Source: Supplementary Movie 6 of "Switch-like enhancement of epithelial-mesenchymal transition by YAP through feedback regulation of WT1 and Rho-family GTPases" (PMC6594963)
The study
The authors grow sheets of MDCK cells (dog kidney epithelial line) inside a stencil on nanostructured ridge arrays (NRA; parallel ridges 800 nm wide, 800 nm apart and 800 nm high, normally collagen-coated), lift the stencil so the sheet can expand, and test what the transcriptional co-regulator YAP and the cell-cell adhesion protein E-cadherin do in this.

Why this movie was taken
It combines loss of YAP with blocking of E-cadherin. Four panels, all on NRA: top row control cells, bottom row YAP knockdown cells (YAP KD, shRNA); left column untreated (labelled Control), right column with an E-cadherin blocking antibody (labelled E-cadherin inhibition). The images look like phase contrast, the method given for time-lapse; there is no fluorescent marker. Brightness and contrast differ between panels. A dashed line crosses each row; it lies near the sheet edge in the first frame, but its meaning is not stated. The printed clock runs from 20 to 360 min, 18 frames, 20 min apart. Scale bar 100 µm.

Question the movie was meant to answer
How do the sheet edge and the cells behave over time in each of the four conditions, and do the conditions differ?

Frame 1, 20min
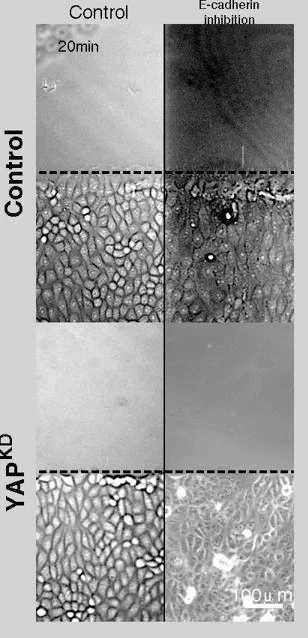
Each panel holds a confluent sheet of MDCK kidney epithelial cells newly freed along one side, with bare ridged, normally collagen-coated substrate ahead of it. From work on other epithelia, edge cells respond to such free space by extending actin-driven lamellipodia and pulling on matrix through integrins. E-cadherin, linked through catenins to actomyosin, passes that pull to the rows behind, so the sheet can advance as a unit. YAP moves between cytoplasm and nucleus with tension, spreading and crowding, and tunes genes for adhesion and the cytoskeleton. The experiment removes YAP, blocks E-cadherin, or does both, asking whether the advance depends on each and whether they act together.

At 20 min all four sheets still end close to the dashed line, so little expansion has occurred. Both sheets without antibody are tightly packed, with clear cell outlines and many rounded, phase-bright cells, some crowded along the YAP-knockdown edge. In control cells given antibody, the margin is already rough and refractile, possibly from loosened contacts or stencil damage. The doubly treated sheet looks finer-textured with bright clumps, probably rounded or dying cells, but the differing contrast makes junction integrity hard to compare. No dependence on YAP or E-cadherin can be judged yet.

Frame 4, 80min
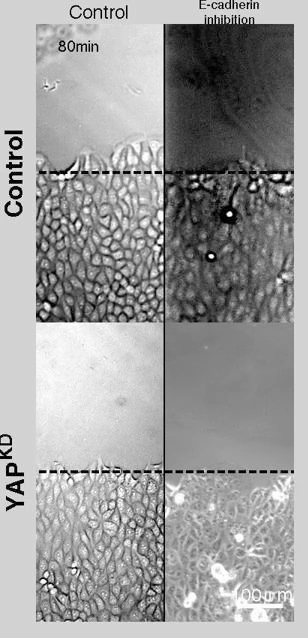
Within the hour, the untreated control cells have turned free space into forward migration. Thin fronts cross the dashed line by 40 min, and by 80 min the sheet pushes out broad lobes two or three cells deep, the foremost about 100 µm ahead, led by cells drawn out across the edge with thin, spread fronts. Those fronts are probably Rac- and Arp2/3-driven lamellipodia. Followers stay packed behind them without gaps, so junctions probably share the pull, while stretches between lobes lag. Ridge guidance could also elongate these cells.

YAP-knockdown cells respond more weakly: only small protrusions, up to about 30 µm, cross the line. They can therefore protrude, yet bulk advance is slower. Their bright, crowded look fades, perhaps because they flatten, but contrast falls over the whole panel, so focus could explain it.

Antibody-treated control cells keep a ragged margin, with one local bulge about 40 µm past the line; blur hides their junctions. The doubly treated sheet starts to come apart instead: cells on both flanks draw back and bare gaps open beside a central group that holds its place, as expected if weakened contacts cannot resist the cells' own contraction. Poor cell health could do the same. The ranking is early, and additive effects cannot yet be separated from delay.

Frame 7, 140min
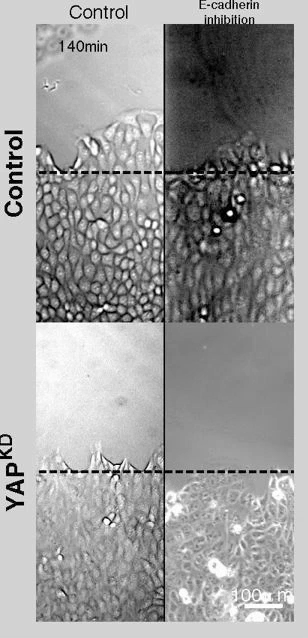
Untreated control cells keep turning edge traction into bulk advance. Their main lobe gains roughly 65 µm in this hour, about 1 µm/min, and the cells behind it become larger and elongated while staying joined. A trailing notch barely moves. Rounded cells behind the front become pairs between 100 and 120 min, consistent with mitosis. A few divisions cannot supply this advance, so spreading and crawling probably do.

YAP-knockdown cells now extend pointed projections, the longest about 80 µm past the line, with taut, concave margins between them. Individual cells evidently grip and pull, but neighbours follow poorly. The arcs probably reflect contractile actin strung between adhesions: MDCK edges elsewhere crawl where convex and use purse-string contraction where concave (PMC12527913).

Antibody-treated control cells now match the untreated pace at their bulge, which gains about 70 µm. The bulge still trails by the distance lost in the first hour, so blocking looks more like a delayed start than slow crawling. It is loose and ragged, fitting weakened cohesion, though blur hides contacts.

The doubly treated sheet splits its behaviour. The flank gaps deepen to about 50 µm behind the line, showing cells losing contact and withdrawing, while the central group sends a very thin, faint front past the line from about 100 min. The cells can thus protrude, but the margin does not move as one.

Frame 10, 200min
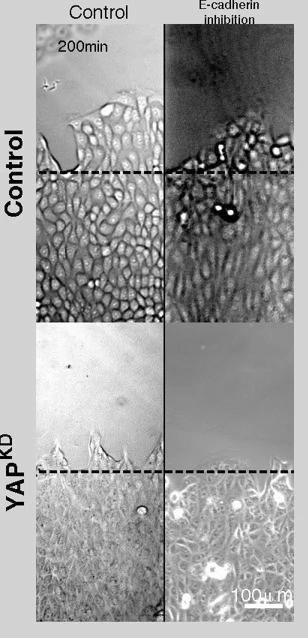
Control cells treated with antibody keep pace with the untreated sheet. Their bulge gains roughly 55 µm in this hour against about 45 µm for the untreated lobe, although the margin on one side barely advances. Blocking E-cadherin therefore limits cohesion more than motility here: leading cells look rounded and loosely packed. Farther back, cells have become long and parallel, pointing toward the free edge, a much stronger alignment than in the untreated sheet. Ridge guidance plus pull from the front could produce it; residual or other junctions could still carry force.

Untreated control cells keep a continuous front while the notch stays pinned, so cohesion does not equalise speed along the edge.

YAP-knockdown projections lengthen by about 30 µm, but the concave margins between them persist. The followers still are not filling in, consistent with poor coupling between leaders and bulk.

The doubly treated sheet reverses its withdrawal. Cells spread back into both flank gaps, which are largely refilled by 200 min, the thin central front thickens with cells, and a flank leader crosses the line by about 180 min. Loss of contact at this edge was therefore temporary, whether through restored adhesion, wearing off of the block or simple respreading.

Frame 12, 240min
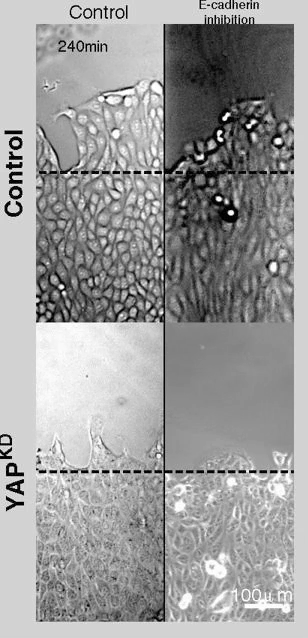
Control cells given antibody are now advancing on a broader front. Their bulge gains about 35 µm, mostly in the first 20 min, while cells on its flank start to follow and long, parallel cells fill in behind. Followers are therefore still being recruited with E-cadherin blocked, through incomplete block, other junctions or parallel crawling along ridges. The untreated lobe gains about as much and its corner leader reaches sideways over the notch, whose base stays pinned. A rounded edge cell there becomes a likely pair by 240 min, consistent with division.

YAP-knockdown cells put most of their advance into one projection, which lengthens by about 40 µm; another gains about half that, a smaller one shrinks, and a smooth concave arc persists. Rounded cells become pairs in the bulk at 220 min and at the edge at 240 min, so these cells probably still divide. Outlines look larger, perhaps from spreading, though focus could contribute.

The doubly treated sheet pushes out a low, multicellular dome, gaining roughly 20 µm, while the flank leader draws out as a narrow process about equally far, some 55 µm past the line. Possibly, blocking E-cadherin relaxes the contractile edge that holds YAP-knockdown neighbours back, letting several cells advance together, but one dome beside one lone leader is weak evidence.

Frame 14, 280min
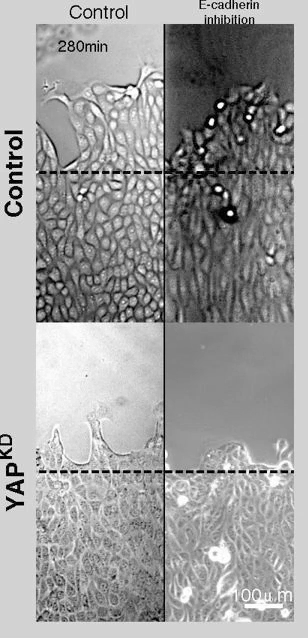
The untreated control sheet keeps advancing by crawling: its front gains roughly 40 µm, led by one stretched, spread cell, while the corner leader reaches farther over the notch, whose base has barely begun to move. A rounded cell inside the lobe becomes a pair at 260 min and has flattened by 280, so division continues within the moving sheet.

Antibody-treated control cells match that pace at the bulge, and the flank now moves out too. Its edge cells stay rounded and loose, with aligned followers behind, which fits weak cohesion with preserved motility.

YAP-knockdown cells lengthen their main projections by 25–40 µm, and a leader at the edge of the view shoots ahead by about 80 µm, some of it perhaps from outside the field. Meanwhile a small spike disappears into a wide, smooth arc. The arc bases barely move, so single leaders can run as far as they grip while edge contraction probably outweighs spreading between them.

The doubly treated dome gains another 20 µm or so, with elongated cells lining up behind it. However, a taut, bright margin now spans from the dome to the flank leader, so my suggestion that E-cadherin block relaxes the contractile edge looks weaker: cells can evidently still hold tension there, perhaps through residual contacts.

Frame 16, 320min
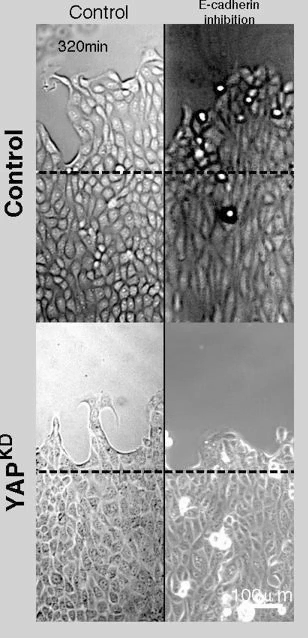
Antibody-treated control cells are turning a local bulge into a broader advance. The bulge gains roughly 40 µm, about 1 µm/min, while the once-lagging flank moves out faster, by about 65 µm, tipped by an elongated leader. Long cells parallel to the advance now fill the region behind the loose edge, so E-cadherin block still permits follower recruitment, probably through ridge-guided crawling and remaining contacts. Far behind the front, a smooth patch without cell outlines is spreading between aligned cells, perhaps a gap where followers have been pulled apart, or one very flat cell.

The untreated control sheet stays continuous. Its foremost leader gains about 40 µm and the corner leader about 50 µm, with less in between and the notch base nearly still. New bright pairs farther back suggest further divisions.

YAP-knockdown cells lengthen their projections by 20–30 µm. The central leader splays into curved lateral processes over a narrow stalk, so it can spread and grip, but the arc bases hold still, consistent with tension along that edge.

The doubly treated dome gains about 20 µm, and the taut margin beside it creeps forward by as much. That contractile edge yields slightly, unlike the YAP-knockdown arcs, but the step is small.

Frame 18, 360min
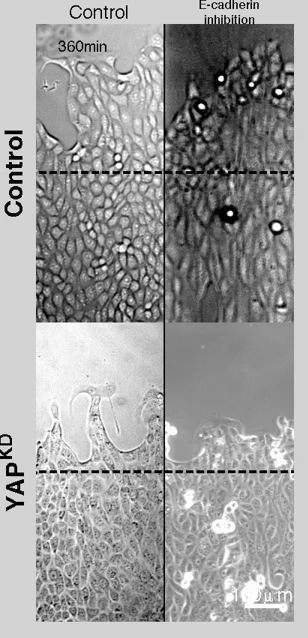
Untreated control cells finally free the notch I called pinned: its base moves forward roughly 45 µm, so the laggards were delayed, not permanently anchored. The middle front, the corner leader and the foremost leader all gain about 40 µm, so the sheet moves as one, although a new small concave edge forms between them. One rounded cell near the notch becomes a pair, consistent with division.

Antibody-treated control cells advance by about 60 µm at both bulge and flank, faster than before, and their furthest front ends only about 30 µm behind the untreated one, though looser. Well behind it, a second smooth, sharply rimmed patch opens to at least 50 by 90 µm. It probably is a hole where aligned followers have parted; the untreated sheet shows none.

YAP-knockdown cells lengthen their projections by only 15–30 µm, trailing a thin process like a retraction fibre, while the arc bases barely move.

In the doubly treated sheet, the dome gains about 40 µm and the gap toward the flank leader fills in, while the other side keeps a taut arc. Blocking E-cadherin may thus partly ease followers' restraint, leaving the front broader but less far forward than the YAP-knockdown tips. One field per condition cannot establish this.

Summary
MDCK cells freed along one side spread and crawl into open space, and the edge's pull reaches followers through junctions and the substrate. Untreated control cells sent thin fronts past the line by 40 min, then advanced as a continuous sheet at about 1 µm/min, about 165 µm beyond it at 140 min and roughly 365 µm at 360 min. One notch lagged until 320–360 min. Likely divisions continued, but too few to explain the advance.

Antibody-treated control cells lost about 60 µm in the first hour, then their bulge kept the untreated pace from 80 min onward. Long, parallel followers filled in behind a loose, rounded front that ended near 340 µm, while smooth patches, probably holes, opened far behind it after 280 min.

YAP-knockdown cells extended narrow projections, reaching about 230 µm by 360 min, while smooth concave margins between them crept only slightly forward. Their early bright, crowded look faded, but focus may explain that.

Doubly treated cells first came apart: flank cells withdrew and gaps opened by 80–160 min while a thin central front crossed the line from about 100 min. The gaps refilled by 200 min, and a dome and a flank leader then reached roughly 140 µm on a broader front.

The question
The conditions differ, but the movie answers only partly. At 140 min the untreated control leads, the antibody-treated control and YAP-knockdown sheets trail, and the doubly treated sheet has partly withdrawn. By 360 min blocking E-cadherin has left control cells nearly as far forward but less cohesive; YAP loss has cut bulk advance and left fingers separated by arcs; both together give the shortest maximum reach, with some gaps filled. YAP loss therefore affects final advance more than E-cadherin block does here. Whether the effects add is unresolved: each condition has one field here, edges are uneven, contrast differs, and knockdown, antibody block and cell health cannot be checked. The study's other movies help in part: Supplementary Movie 5 shows the same fingers and arcs in another YAP-knockdown field, while in Supplementary Movie 7 an antibody-treated control edge is looser still, with cells strung out far ahead of it by 340–360 min.

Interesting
First, YAP-knockdown arcs stay smooth while neighbouring leaders lengthen (240–360 min). A contractile actomyosin cable, as at other concave MDCK edges (PMC12527913), or poor spreading of followers could restrain them. Supplementary Movie 11 favours contractility: with the ROCK inhibitor Y27632, YAP-knockdown cells send out a broad multicellular lobe to about 330 µm, though arcs remain. Imaging actin and phospho-myosin and cutting the arc by laser would show whether a cable exists.

Second, antibody-treated control cells become long and parallel behind a disordered front, far more aligned than untreated cells from 140–200 min on. Contact guidance, which steers epithelial sheets on patterned films (PMC3504005), may organise followers when E-cadherin is impaired, or remaining junctions may transmit pull. I am confident of the alignment, less of the cause. Rotated ridges, flat substrate and α-catenin depletion would separate these.

Third, doubly treated cells withdraw, recover and then speed up: the dome gains about 20 µm per 40 min after 240 min, then about 40 µm in the last 40 min. Antibody loss, slow adaptation or recovery from poor health could explain this. Confidence in the cause is low with one field; replicates with antibody replenishment, junction staining and viability dyes would help.

